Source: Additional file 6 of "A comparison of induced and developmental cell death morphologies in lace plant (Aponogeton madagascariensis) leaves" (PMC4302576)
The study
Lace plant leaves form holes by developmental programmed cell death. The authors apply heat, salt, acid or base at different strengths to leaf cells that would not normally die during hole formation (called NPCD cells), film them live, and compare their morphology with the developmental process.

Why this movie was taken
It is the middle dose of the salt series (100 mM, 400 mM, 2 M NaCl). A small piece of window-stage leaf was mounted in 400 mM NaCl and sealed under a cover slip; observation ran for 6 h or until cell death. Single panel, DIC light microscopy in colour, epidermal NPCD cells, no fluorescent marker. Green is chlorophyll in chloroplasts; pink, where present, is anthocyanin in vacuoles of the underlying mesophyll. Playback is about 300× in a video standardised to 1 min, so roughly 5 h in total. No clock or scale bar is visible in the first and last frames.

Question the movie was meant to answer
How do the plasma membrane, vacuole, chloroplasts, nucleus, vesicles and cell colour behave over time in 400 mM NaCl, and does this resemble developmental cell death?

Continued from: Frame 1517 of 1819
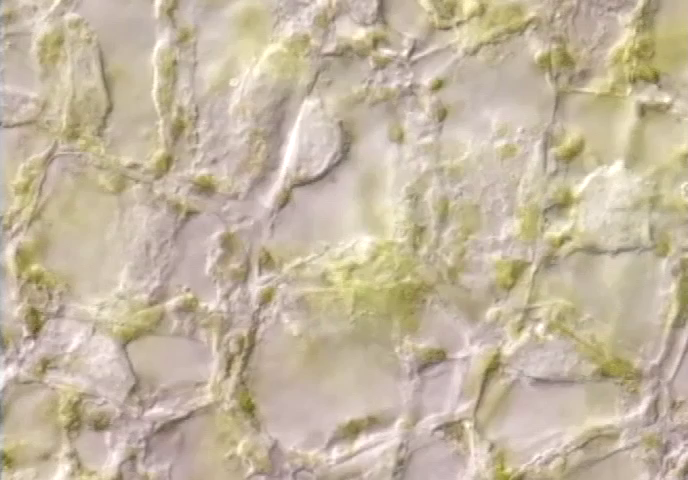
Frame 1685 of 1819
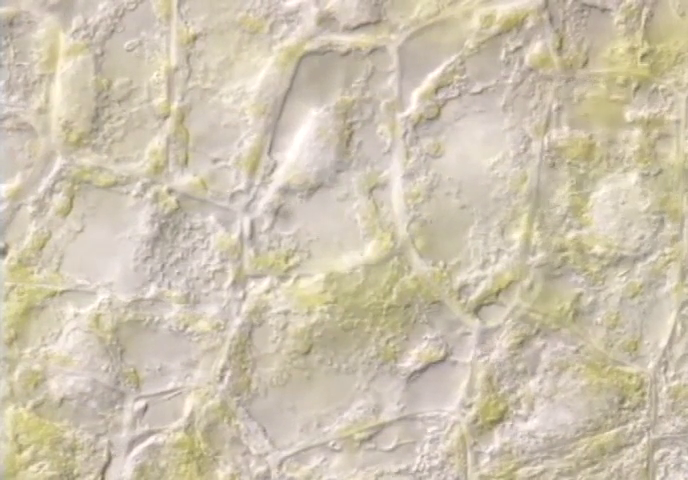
Cells now begin to lose their internal order one after another over roughly 28 minutes. For the first ten minutes or so little moves. Then, about 12 minutes in, contents of a cell at the lower left edge shift abruptly over a few minutes and a green, granular mass appears. About 23 minutes in, the lower right cell follows: within about two minutes its textured body is displaced, the clear space below fills with granules, and its chloroplasts scatter. A few minutes later the right-hand cell's clear spaces above and below its square compartment become granular too.

These bursts are too local and too fast to be the slow focus climb, since walls and neighbouring cells hardly move. The loss of a clear interior in favour of mixed granular cytoplasm is what tonoplast collapse would produce, and it resembles the stage the authors label so in their 2 M NaCl movie. Collapse of the whole protoplast would look similar, and no marker separates the two. If salt had been swelling these vacuoles, they may have failed when the membranes could stretch no further.

The right-hand cell's square patch survives, ringed by chloroplasts, while the central and lower central cells keep clear interiors. Redness across the field declines as it brightens, which may include anthocyanin loss.

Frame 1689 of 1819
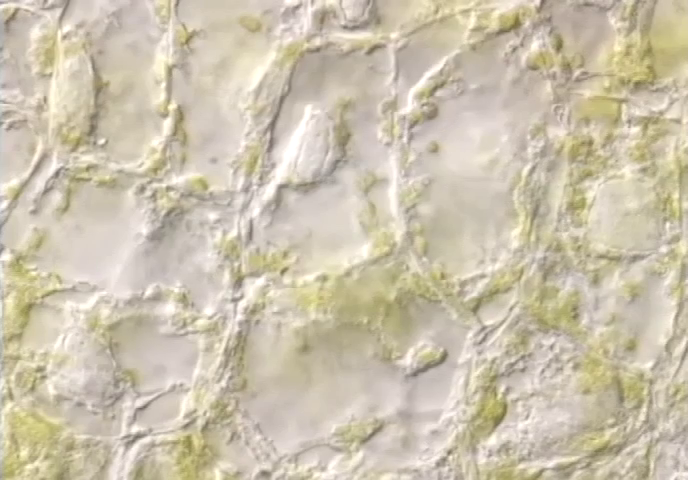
About 40 seconds pass, and focus drops from the outer walls into the protoplasts across the whole field, too uniformly for a new shrinkage or collapse. The deep view instead shows which cells have already broken down.

The lower right protoplast stays granular right through, unlike on the previous plunge, and so does most of the right-hand cell, where clumped plastids and granules replace the clear spaces seen earlier. Because their contents moved suddenly minutes before, loss of a separate vacuole explains this better than a shallower focus. The right-hand cell's square patch alone keeps a smooth face and sharp lower edge, so it is probably a compartment or pocket that survived.

The lower central cell, the central cell and the left-hand cells still have clear interiors edged by clumped, green chloroplasts, so their vacuoles probably remain separate. Neighbours exposed to the same bath are therefore at different stages.

The central cell's compartment narrows to a point and resolves into lengthwise creases beside a chloroplast cluster. Slack, folded membrane around a plasmolytic pocket would look like this, though a wrinkled vacuole lobe is possible. Viability remains untested.

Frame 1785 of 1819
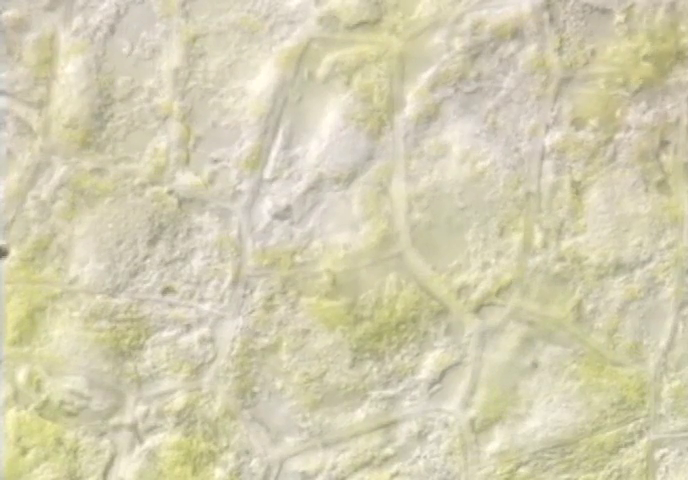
Breakdown reaches the remaining cells within about 9 minutes, each on its own. First the two left-hand cells lose their clear interiors over about four minutes: the upper one fills with coarse granules from its textured side, and the small one's partitioned contents mix. About 6 minutes in, the lower central cell's green mass moves so fast that it smears while the walls stay sharp, and granules then spread over the clear space beneath it. The central cell follows within a minute or two; its textured bag shifts, its side plastids are displaced toward the wall, and a creased sheet spreads from its left wall.

This order could be mistaken for focus climbing over protoplasts of different height, but chloroplasts change place relative to fixed walls. The most likely cause is tonoplast collapse, which lets vacuolar sap and cytoplasm mix, or collapse of the whole protoplast. Afterwards contents barely move, and the final blur is the climb to the outer walls.

In the lower central cell, the crowded chloroplast mass ends below a clear gap with its edge drawn into points toward the wall, suggesting that membrane anchors still pull on a withdrawing remnant. The plastids look paler as the whole field brightens, which does not show pigment loss.

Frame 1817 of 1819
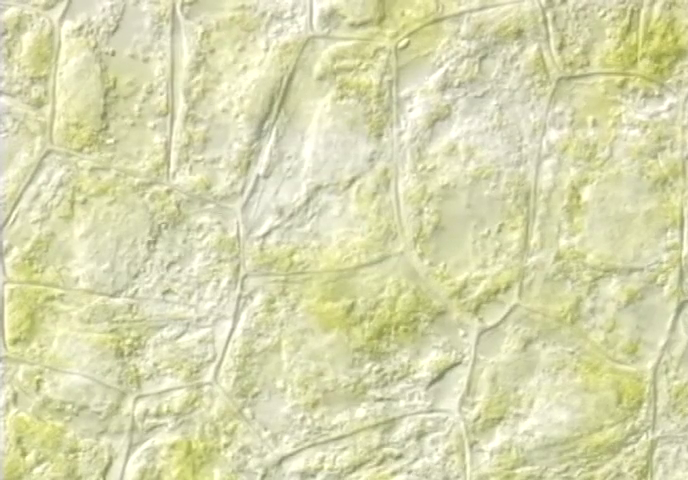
The cells end as collapsed, granular remnants within intact walls. An abrupt refocus opens this interval, together with a step in overall colour, and over about five minutes outlines and plastids barely move. The stillness suggests that the burst of collapse is over in these cells. Green clumps stand out again, so their recent paleness was optical, but the colour step makes any last change in pigment unreadable here.

The central cell's creased sheet ends in a crumpled, scalloped edge running from its left wall across the interior, fitting slack membrane left after the protoplast lost its shape. The lower central and left-hand interiors stay granular. This view is shallower than the earlier plunges, but these cells lost their clear spaces minutes before while their plastids were thrown out of place, so loss of separate vacuoles is now the better reading. The central cell's right-hand neighbour has a smoother oval ringed by plastids, which may be a remaining compartment.

Membrane retraction hours before vacuole failure, with chloroplasts still green, looks more like osmotic and ionic injury than developmental death, where retraction follows vacuole collapse. These breakdowns probably mark death, although no viability dye confirms it.

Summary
Salt draws water from the large vacuole, so the protoplast shrinks from a wall that keeps its shape. Plasmolysis had begun by frame 1, was mostly complete within about 20 minutes (frame 130), and held a plateau until about 2.3 h (frame 830). Threads still tied membranes to walls. The protoplasts then re-expanded in unchanged salt: by 3 h (frame 1093) the lower central cell's gap was about 40% of its plateau width, and its neighbour's about a quarter. Water probably followed Na⁺ and Cl⁻ leaking or being taken up. Chloroplasts rounded from pointed lenses to pale-centred discs between about 1 and 2.5 h, and granules built up in some cells. The right-hand protoplast bulged out of view by about 3.3 h (frame 1200).

Cells then broke down one by one. A neighbouring compartment was probably lost between frames 1437 and 1517; sudden local mixing struck the lower left edge (about 1590), the lower right cell (1653–1665), the right-hand cell (1673–1685), the left-hand cells (1697–1721), then the lower central and central cells (1725–1745), about 4.4 to 4.85 h. Each burst took a few minutes or less while walls stayed still. Clear interiors became granular, as tonoplast collapse would cause.

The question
Largely answered. Plasma membranes retract first, re-expand from about 2.3 h, and the protoplasts fail late. Vacuoles probably stay separate until about 4 h, then collapse cell by cell (1585–1745). Chloroplasts stay green, round up before the authors' swelling label (1093) and clump; outline area shows no clear growth. Granules, probably vesicles, increase in the lower central cell but not in its right-hand neighbour. No nucleus is securely identified. Redness falls across the field in the last hour, but a colour step at frames 1785–1789 makes the final cast unreliable. The order, retraction hours before vacuole failure, is the reverse of developmental death, where vacuole collapse comes first and chloroplasts degrade. The authors' 2 M movie likewise has early plasmolysis, swelling and then labelled tonoplast collapse. The movie supports osmotic then ionic injury, not a specific death programme; death is inferred, not tested.

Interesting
First, re-expansion in constant salt precedes breakdown, as if salt entry swells vacuoles until they fail. High confidence that gaps narrow, moderate that salt entry drives it; image Na⁺ and a tonoplast marker at fixed depth, and compare an isosmotic, poorly permeating solute.

Second, collapse visits the tracked cells separately within about 25 minutes (frames 1585–1745), rather than together. Differences in salt uptake, vacuole size or a signal passing between neighbours could set the timing. High confidence in separate local events, low on cause; map collapse times over a wider field with viability dye.

Third, the pink behind the upper gap fades to its surroundings between about 2.3 and 3.5 h (frames 830–1250), while a lower gap reddens and a patch at the upper right stays pink. Mesophyll vacuoles may leak anthocyanin before the epidermis collapses. Moderate confidence in the local fading, low on leakage; recentring at 1393–1397 later shifted pink tissue at the top edge, so its absence at 1817 proves nothing. Test by microspectrophotometry at matched depth.

